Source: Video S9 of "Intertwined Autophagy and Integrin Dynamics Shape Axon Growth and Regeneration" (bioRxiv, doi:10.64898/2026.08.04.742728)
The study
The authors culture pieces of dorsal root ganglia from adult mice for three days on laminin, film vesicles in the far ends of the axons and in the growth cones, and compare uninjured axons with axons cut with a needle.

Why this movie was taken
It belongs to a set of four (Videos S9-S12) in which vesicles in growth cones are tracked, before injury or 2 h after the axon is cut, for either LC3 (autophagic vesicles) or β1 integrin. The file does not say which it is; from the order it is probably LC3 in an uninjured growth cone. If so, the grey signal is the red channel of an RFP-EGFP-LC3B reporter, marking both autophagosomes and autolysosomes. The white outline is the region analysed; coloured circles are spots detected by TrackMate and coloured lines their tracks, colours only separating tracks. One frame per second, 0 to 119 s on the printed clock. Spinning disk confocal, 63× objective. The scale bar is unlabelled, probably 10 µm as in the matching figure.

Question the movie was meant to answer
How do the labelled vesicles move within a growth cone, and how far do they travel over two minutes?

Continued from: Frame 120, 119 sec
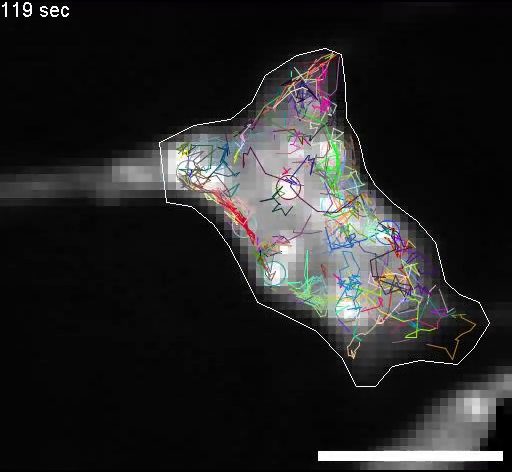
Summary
The growth cone acts as a stocked holding area where vesicles, probably LC3-positive autophagosomes and autolysosomes, are shuffled, probably by motors, in short bursts while the cone keeps roughly the same shape. At 0 s, cargo crowds the leading side. Over the first 30 s it loosens into vesicles that hop 1-2 µm, often double back, or stay put. Clusters form and disperse: one in the middle builds by 46 s and breaks up by 48 s, and the upper crowd disperses at 61-63 s, which argues against lasting fusion into large organelles. The pace of this reshuffling stays about the same throughout.

The shaft carries cargo both ways. Material fills the neck at 66-67 s and gathers just outside by 70 s, as the neck and the farther shaft both lose signal, so outgoing and shaft cargo probably meet there. Part of it runs up the shaft by 74 s. By 80 s, only cargo just inside the neck remains at the exit. The shaft's main body leaves view by about 92-94 s, the neck vesicle steps out and returns at 104-106 s, some cargo may enter at 108-110 s, and another exit attempt stalls from 116 s. Kinesin and dynein probably compete, with cytoskeletal confinement adding pauses; neither was imaged.

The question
Partly answered. Vesicles mix pauses or confined jitter with reversible runs of about 1-4 µm, often at 1-2 µm/s, so they appear to travel farther than they are displaced. The upper-lobe vesicle swinging without net gain (16 s), the patch sent to the lower cone and apparently returned (50-57 s), and the 4 µm mid-cone run (115-119 s) show the range. Distances assume a 10 µm scale bar.

Total distance per vesicle over two minutes is not settled. With about 20 spots per frame, an unrelated one lies within 1 µm of any given place more than half the time, so longer one-second jumps inside the cone may be exchanges of identity. Tracking also stops at the neck, and the final track map accumulates many different vesicles. Export and import remain inferred, and one cone cannot show the effect of injury.

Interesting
1. Cargo repeatedly pauses at the neck (66-71, 80-96, 116-118 s). The axon's entrance may limit export, for instance through motor switching or microtubule arrangement. Moderately sure of the pausing, unsure of the cause. Test: photoactivate LC3 in the cone, follow it across the neck with labelled microtubules, and inhibit dynein.

2. By 119 s, tracks overlap in a narrow band about 4 µm long between the neck and rear margin, while part of the cone's upper interior has few. Vesicles may share a microtubule bundle. Fairly sure of the route, less of its basis; cone thickness or detection could bias it. Test: image tubulin alongside, then depolymerise microtubules.

3. The far lower corner loses about half its signal in the first 48 s, then stays dim with only occasional vesicles, while the thin process beyond the upper lobe fades only after about 75 s. The periphery may be thinning or losing microtubule access, one part at a time. A neighbouring neurite keeps its brightness, so uniform bleaching is unlikely to be the main cause, but focus or simple departure of vesicles could explain it. Low confidence. Test: z-stacks with membrane and EB3 markers and a bleaching control.

